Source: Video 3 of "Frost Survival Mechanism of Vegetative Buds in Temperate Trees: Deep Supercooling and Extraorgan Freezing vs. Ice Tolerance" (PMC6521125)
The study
The authors collected twigs of 37 woody species in midwinter near Innsbruck, Austria, and used infrared video to follow freezing in and around overwintering buds.

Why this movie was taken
It shows a terminal bud of Acer platanoides (Norway maple) on a twig piece about 3 cm long, cut lengthwise and filmed on the cut face while cooled at 4 K/h. Ice was seeded in the stem with ice-nucleating bacteria. Another movie covers an earlier, warmer stage; this one was taken more than 6 h later, near -26.8 °C. No dye is used. It is infrared differential thermal analysis: a thermal image from just before is subtracted, so brighter grey means warming, as when water releases heat on freezing. Speckle is presumably camera noise. The camera recorded 15 images per second; playback speed, scale and orientation are not given, and no clock or labels are visible in the frames supplied.

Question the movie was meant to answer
At this temperature, does any heat release appear in the sample, and if so where does it start, how does it spread and how fast?

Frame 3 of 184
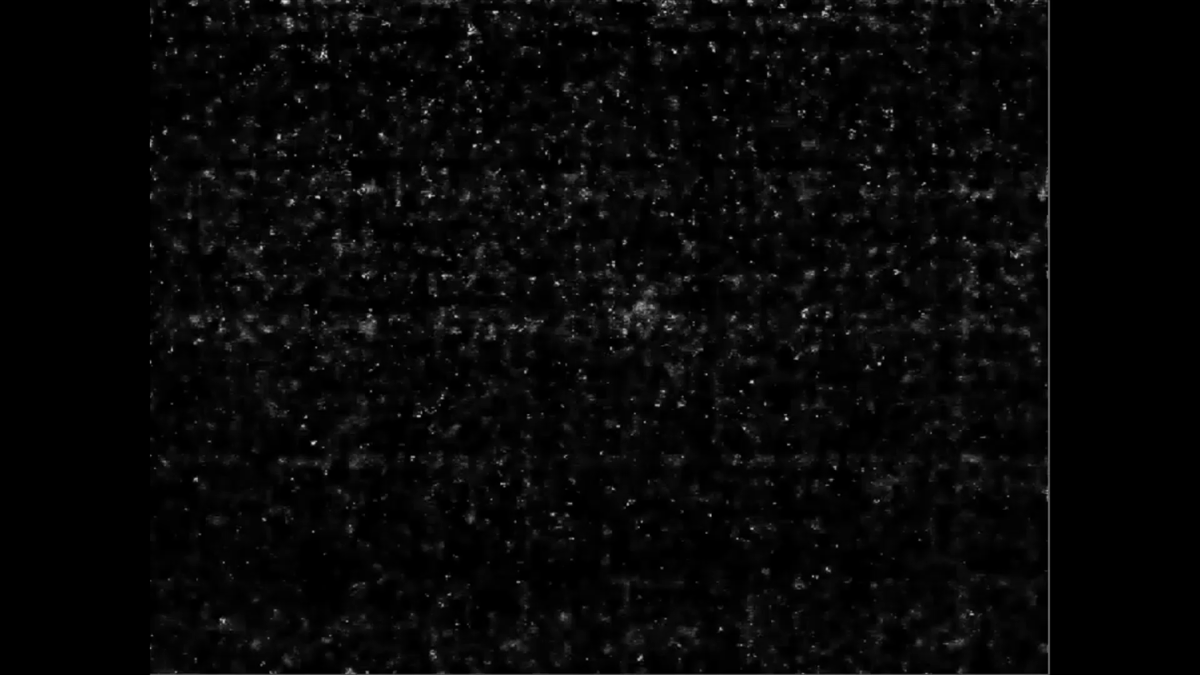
A dormant Norway maple terminal bud is a short embryonic shoot, its apical meristem and folded leaf primordia wrapped in protective scales and joined at the base to the twig's xylem, bark and pith. In many temperate woody species, ice fills the stem and scales at mild subzero temperatures but is kept out of the shoot primordium by a structural barrier at the bud base. The enclosed cells either lose water to ice outside them or keep it liquid by supercooling. Supercooled water is metastable, and once ice enters, it usually freezes within the cells, which is lethal.

Cooling at 4 K/h for more than 6 h means the stem was seeded some 24 K or more above the present -26.8 °C, so stem ice is probably long established. The experiment now asks whether any liquid water remains to freeze abruptly.

Most of the sample shows no warming distinguishable from noise, and subtraction hides steady tissue, so neither bud nor stem can be outlined. One small, dense cluster near the middle of the field stands out. It could be the first latent heat from a tiny freezing volume, perhaps in the primordium, but a single frame cannot exclude noise or identify the tissue. Persistence and growth would support freezing.

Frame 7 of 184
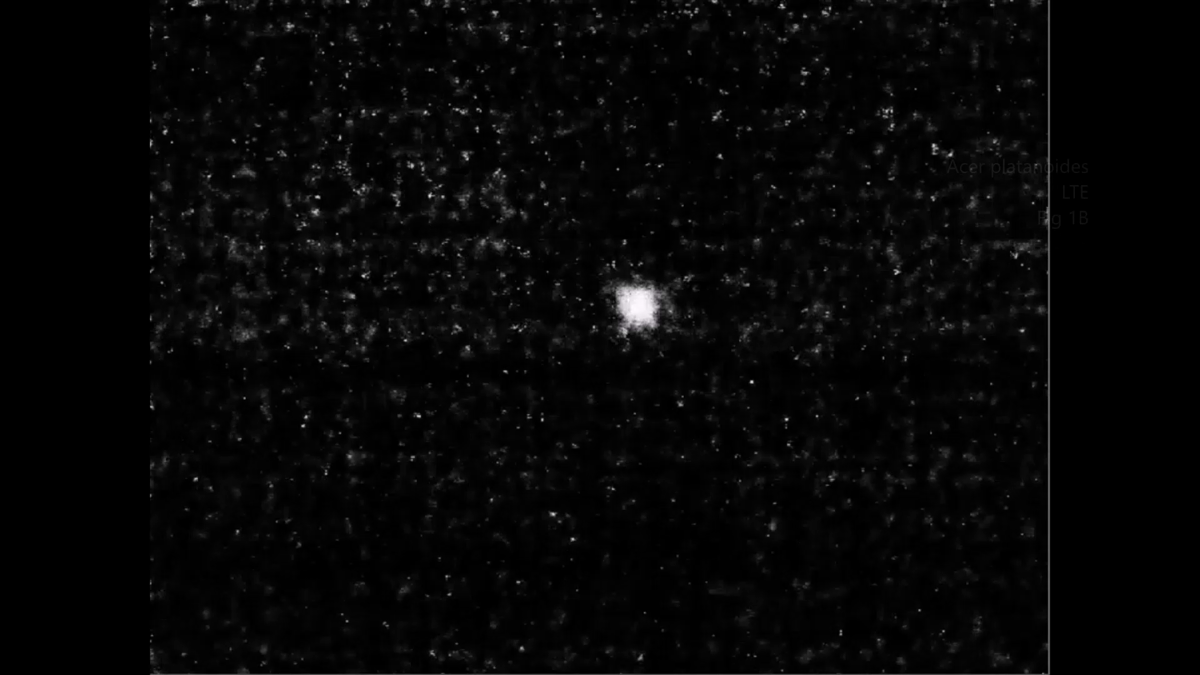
Water that had stayed liquid down to about -26.8 °C is now freezing abruptly in one small compartment of the bud. The faint cluster of the first note has strengthened in place into a compact, strongly warmed spot, so it was the onset of freezing rather than noise. The authors' label appearing on the frame, "LTE", presumably means low-temperature exotherm, the heat burst from deep-supercooled tissue.

Sudden release fits supercooling: once a crystal forms, ice runs through metastable water and latent heat is freed faster than it can drain away. Cells losing water to outside ice would warm only weakly and gradually. The spot widened early, then mainly intensified, and the surroundings show no distinct front, which suggests a bounded volume.

The companion movie of the earlier stage outlines the same bud and twig in what appears to be the same position. There the spot falls inside the scales, in the basal part of the inner bud, above where the stem's warming had stopped, so the tissue is probably the shoot primordium. Its fuzzy rim could be conducted heat rather than ice. Ice may have breached the basal barrier or nucleated inside, as it did in Norway spruce primordia (PMC5725666); this movie cannot tell which. Freezing within these cells would probably kill them.

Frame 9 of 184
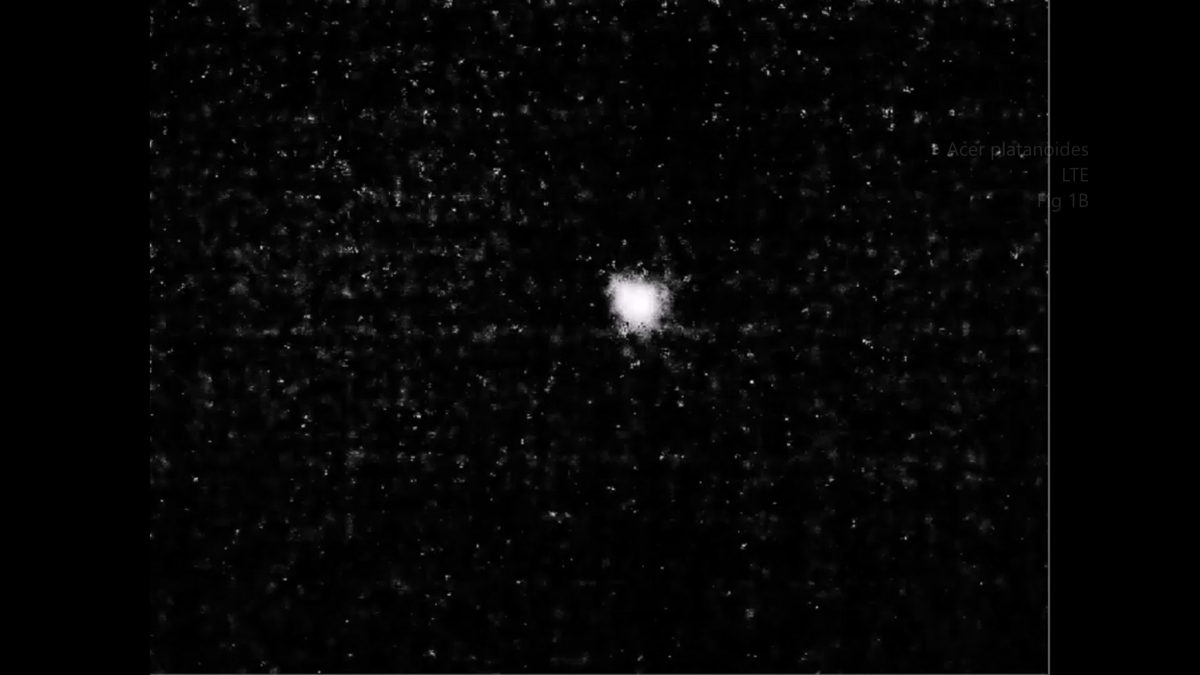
The small compartment that began freezing is still giving off heat faster than its surroundings can carry it away. Its warm patch has widened by roughly a third while staying centred on the same place, so the exotherm is still building. The earlier impression that the spot had mostly stopped widening no longer holds.

The patch grew on all sides, with a solid centre and a ragged rim and no streak running off toward stem or scales. Two processes could produce this: ice spreading through the remaining supercooled cells, or latent heat conducting into neighbouring tissue. Both probably contribute, and the soft edge suggests that conduction makes up at least the rim. Ice racing along xylem would more likely have drawn an elongated track. Tissue beyond probably holds little supercooled water, having frozen or dehydrated earlier, so it would only receive heat. The core is near the display maximum, so its peak warming cannot be judged.

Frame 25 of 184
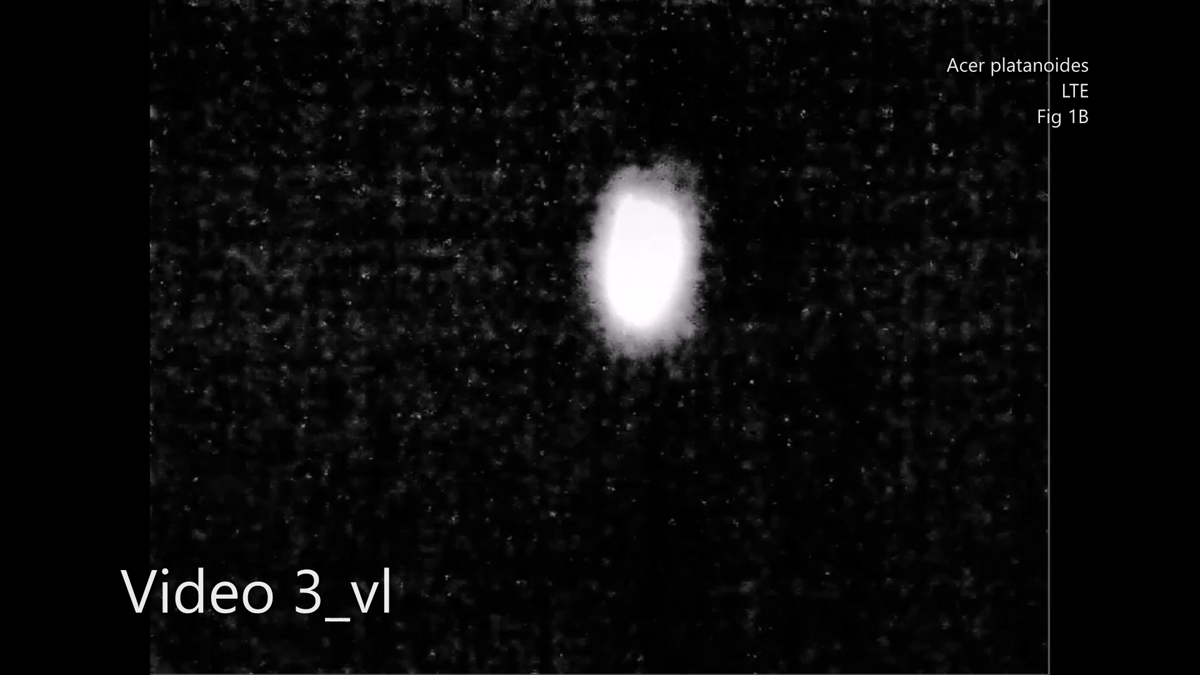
Ice has now run through most of what is probably the supercooled shoot primordium, in steps rather than evenly. After the first spot, a second site farther toward the bud tip and slightly to one side warmed sharply. It appeared between one image and the next, about a quarter of a twig width away and already joined to the first by a narrow neck. Heat conduction would have faded with distance, so this was new freezing, most simply ice travelling along continuous tissue, although separate nucleation is possible.

The two sites fused into a curved body around a cool notch. The opposite side then warmed, including a narrow streak beside the notch, before the whole became a filled oval. Maple bears leaves in opposite pairs, so the lobes may be leaf primordia on a short axis, freezing one after the other, with the notch a gap or late-freezing tissue.

The first spot was therefore only part of the supercooled volume, correcting my single small compartment. The oval is about half a twig width long and, judged by the outline in the companion movie, lies wholly inside the bud scales. The sharp core probably approximates the frozen organ and the soft halo conducted heat. No track runs into the stem, consistent with a thermally and structurally isolated primordium.

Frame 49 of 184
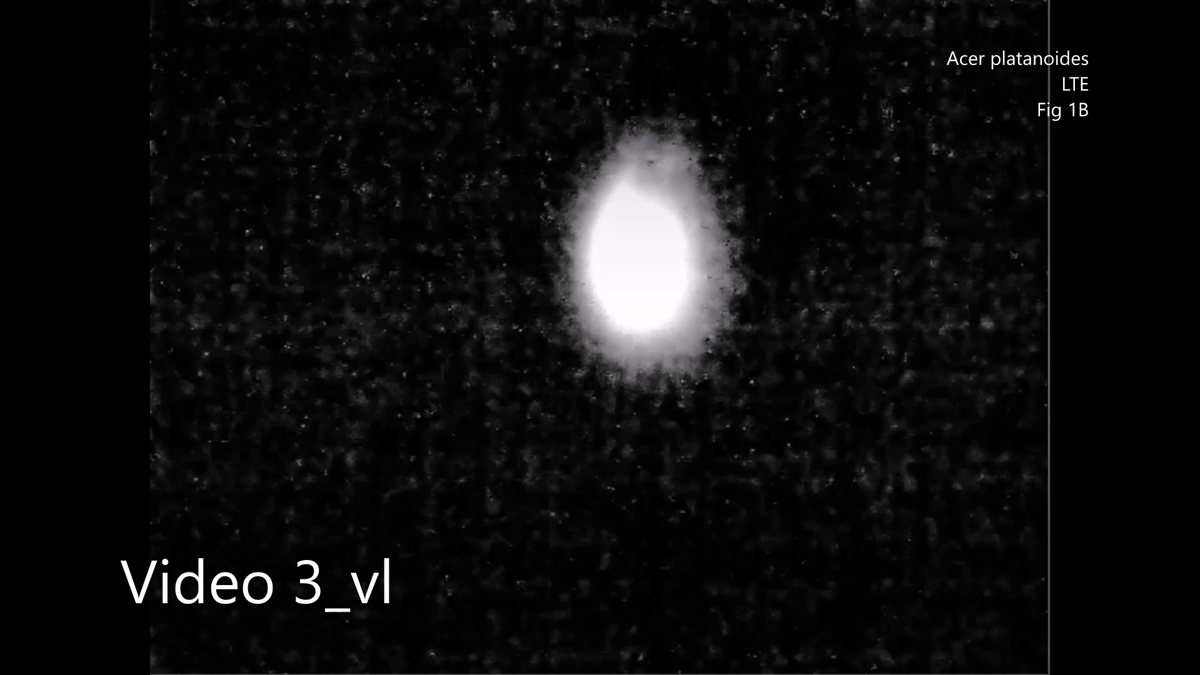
The stepwise spread of ice has given way mainly to latent heat soaking outward from the frozen tissue, probably the primordium, into the surrounding bud. The halo's outer edge has widened by nearly half, smoothly and slightly more slowly with time, while the core widened by about a third, likewise smoothly. Conduction does this, whereas freezing earlier jumped from lobe to lobe. Because the core's edge also crept outward smoothly, it is partly a temperature contour, so I was too confident that it approximates the organ's outline.

One exception to the even growth is a small point at the core's tipward end, which sharpened over the last few images. It continues the line of the narrow streak seen earlier beside the notch, so it may be heat moving along the same structure, perhaps the tip of a leaf primordium, or a little water still freezing there. Its gradual emergence gives no sign of an abrupt new pocket.

The core shows no cooling yet, though saturation could hide it, so heat is still arriving or draining slowly. The halo remains lopsided, probably reflecting uneven thermal contact with scales, gaps or neighbouring tissue, and no separate freezing has appeared beyond it.

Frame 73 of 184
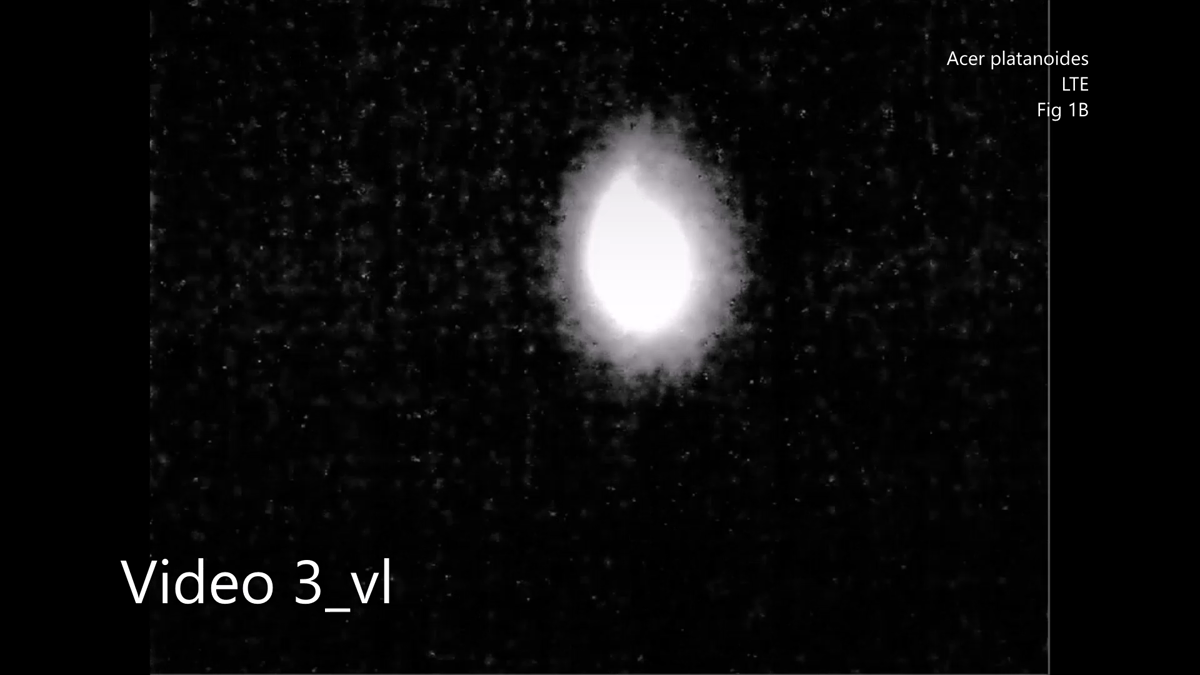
Latent heat is still soaking from the frozen tissue, probably the shoot primordium, into the rest of the bud, and no new compartment has frozen. The halo's outer edge widened by only about a tenth, smoothly and on all sides, while most of the core's edge barely moved. This fits conduction into tissue that mainly receives heat, since fresh ice in supercooled cells should add sharp, sudden patches.

The small point at the core's tipward end lengthened gradually into a beak, then stopped and has perhaps begun to draw back slightly. Heat moving along a narrow structure, perhaps a leaf primordium tip, would behave this way, and so would a last trace of water freezing slowly there. The concave edge beside it persists, perhaps marking a gap or poorer thermal contact.

The rest of the core shows no cooling, although saturation would hide a modest fall. Abrupt freezing probably converted only part of the water, as released heat warmed the tissue; the remainder may still be freezing as that heat drains. In grapevine buds, X-ray imaging showed freezing movements continuing for minutes, after the brief period of rising temperature (PMC6802181).

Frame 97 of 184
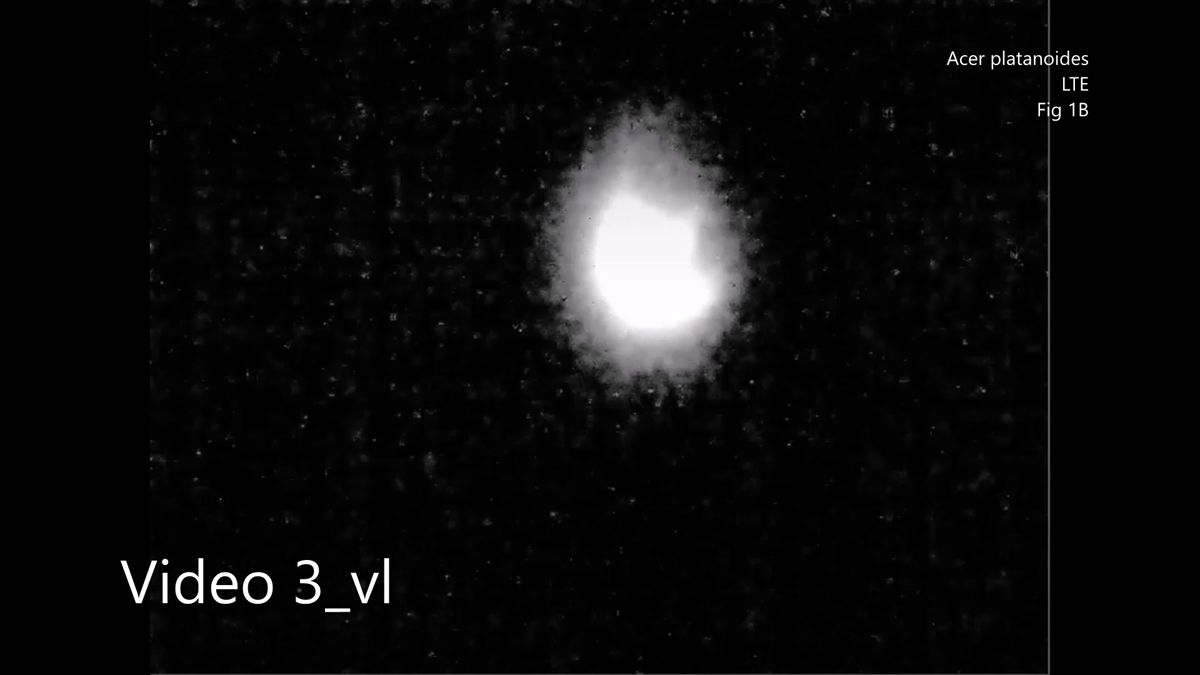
A further part of the bud, beside the first frozen mass, is now freezing, after a pause in which the original tissue began to cool. At first the core's pointed, tipward end faded and its edge drew back, so heat was leaving there faster than freezing supplied it. Then one flank swelled near the basal end, and a second projection soon followed farther toward the tip along the same flank, leaving a cooler bay between them.

Conduction from a cooling core cannot make sharp new lobes, so this is fresh latent heat. My earlier reading that the halo mainly received heat was wrong: part of it still held supercooled water. The delay suggests a barrier to ice between compartments, perhaps between neighbouring leaf primordia.

Ice could have crossed that barrier from the first mass, which touches the swelling. It could equally have entered afresh from the bud base, since both bursts began at the end nearest the stem. Independent nucleation is less likely, because the earlier heat had warmed this flank, but it is not impossible. The bay may be tissue not yet frozen. The halo's outer limit has barely moved, probably because the new heat has not yet reached it.

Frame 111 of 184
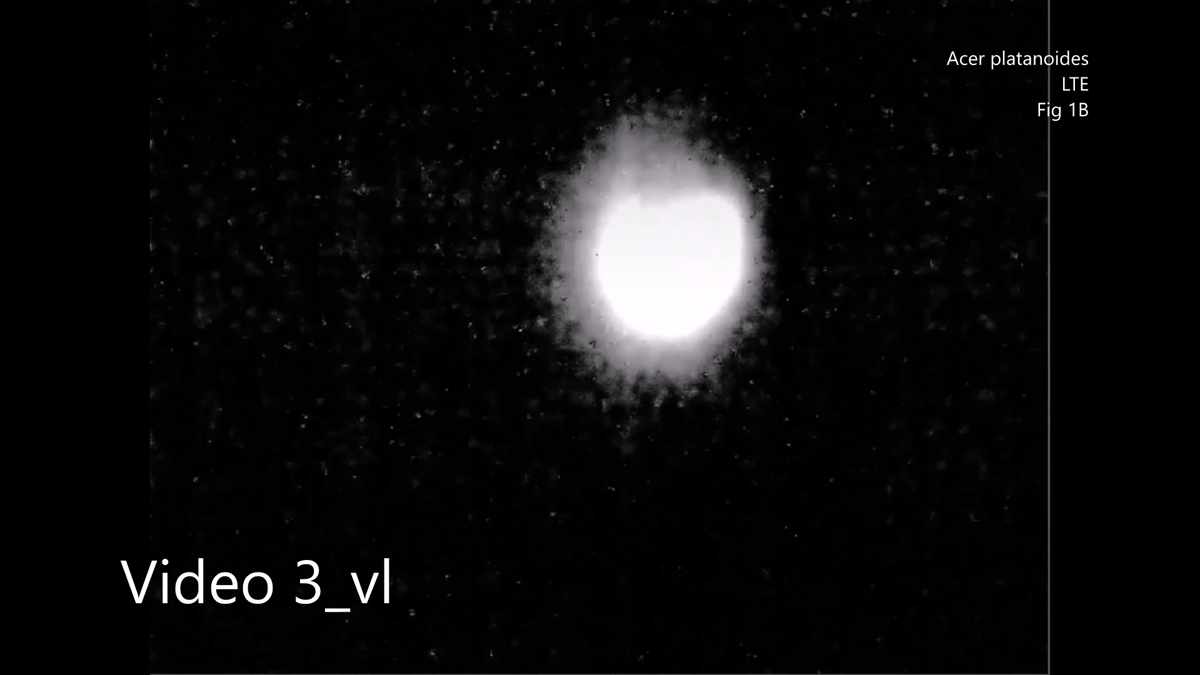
Ice is now running lengthwise through the second compartment, and most of that flank has frozen. The lobe near one end advanced along the outer side of the cooler bay toward the other projection, reducing the bay to a notch and then a faint remnant. The far corner filled next, leaving a broad, continuous flank. This supports the bay having been tissue not yet frozen, although heat from three sides could have helped close it.

The directional advance suggests ice following an elongated organ, perhaps a second leaf primordium lying against the first. The warm edge there is steep with only a thin halo, as expected when latent heat is released faster than it conducts away. That halo has only begun to shift outward, while the opposite flank has barely changed, so this burst is local.

The first mass's pointed end has faded further, so it is still losing heat while its neighbour freezes. The supercooled water was thus probably held in at least two partly separate units.

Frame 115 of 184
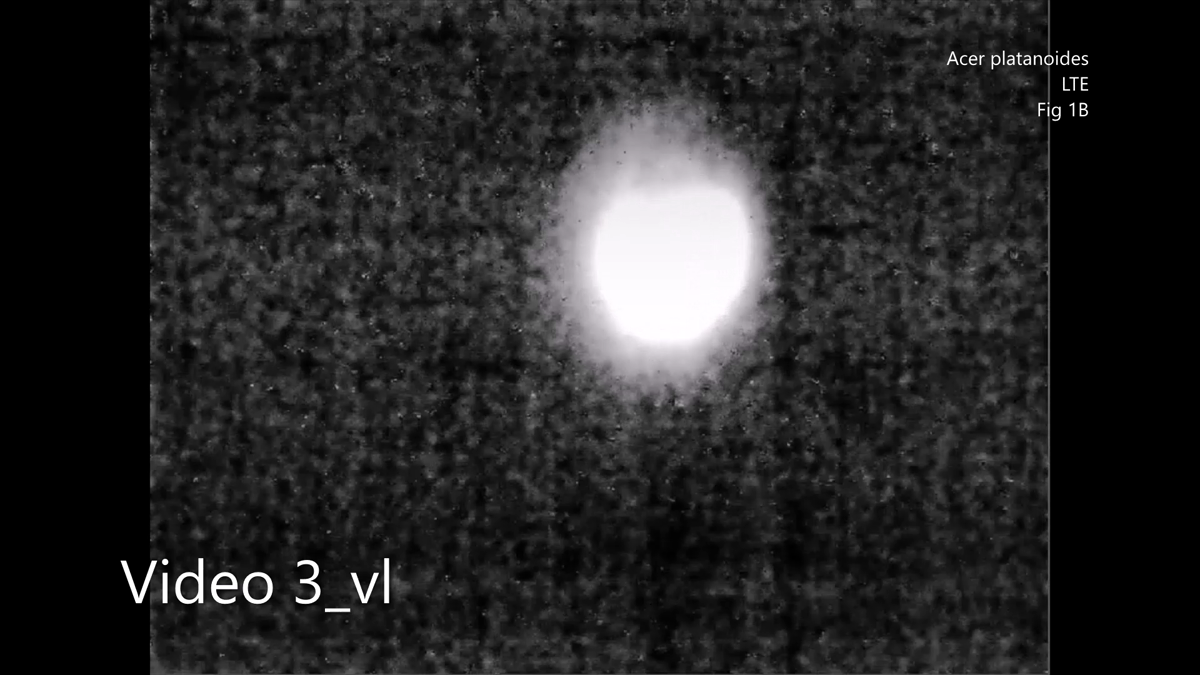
The rapid run of ice through the second compartment appears to be nearly over, and its heat is now evening out across the two frozen units. No new lobe or track appeared. The flank that froze last crept outward only slightly, and the small notch at the tipward end, where the first mass had been fading, smoothed into an almost straight edge. Conduction from the newly frozen tissue would blur such a step, although a last remnant freezing there cannot be excluded.

The whole field brightened together, including areas far from the bud, which is too fast and widespread for heat spreading through tissue. It is more likely a shift in the camera signal or the subtraction reference, and it would also push the core's edge outward, so part of the slight widening may not be real warming.

The stem still gives no evidence of its own freezing burst. A broad patch just below the bud brightened less than its surroundings. It lies over the middle of the twig, where the companion movie also looks darker before the stem froze, so it is probably twig tissue differing slightly from its surroundings in temperature or signal rather than merely uneven camera response.

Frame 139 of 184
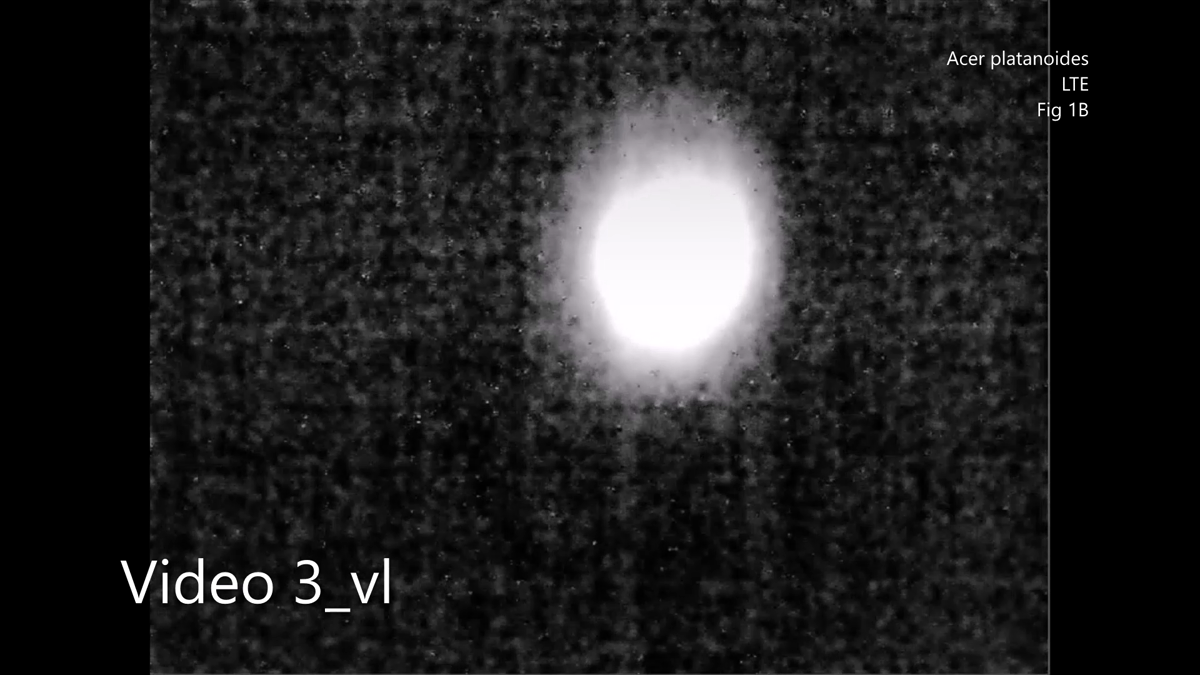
Heat from the second frozen compartment is now soaking into the surrounding bud, and the two frozen units, probably parts of the embryonic shoot, are merging into one warm mass. On the flank that froze last, the thin halo has thickened steadily, the delayed spread expected after latent heat was released faster than it could conduct away. The core widened only slightly there and extended a little more at both ends, while the opposite flank hardly moved. The tipward end, where the first mass had been cooling, has warmed outward again and rounded off, probably by heat from its neighbour, although slow freezing of remaining water could contribute.

No sharp lobe or track appeared, so there is no sign of a third compartment freezing. The field-wide brightening has eased only partly, yet the core grew while it was easing, so I was probably too cautious about its widening: at least some is real warming. Faint shading across the core follows image rows, so it is not evidence of cooling. The twig's middle stays slightly darker than its surroundings, so the stem still shows no burst.

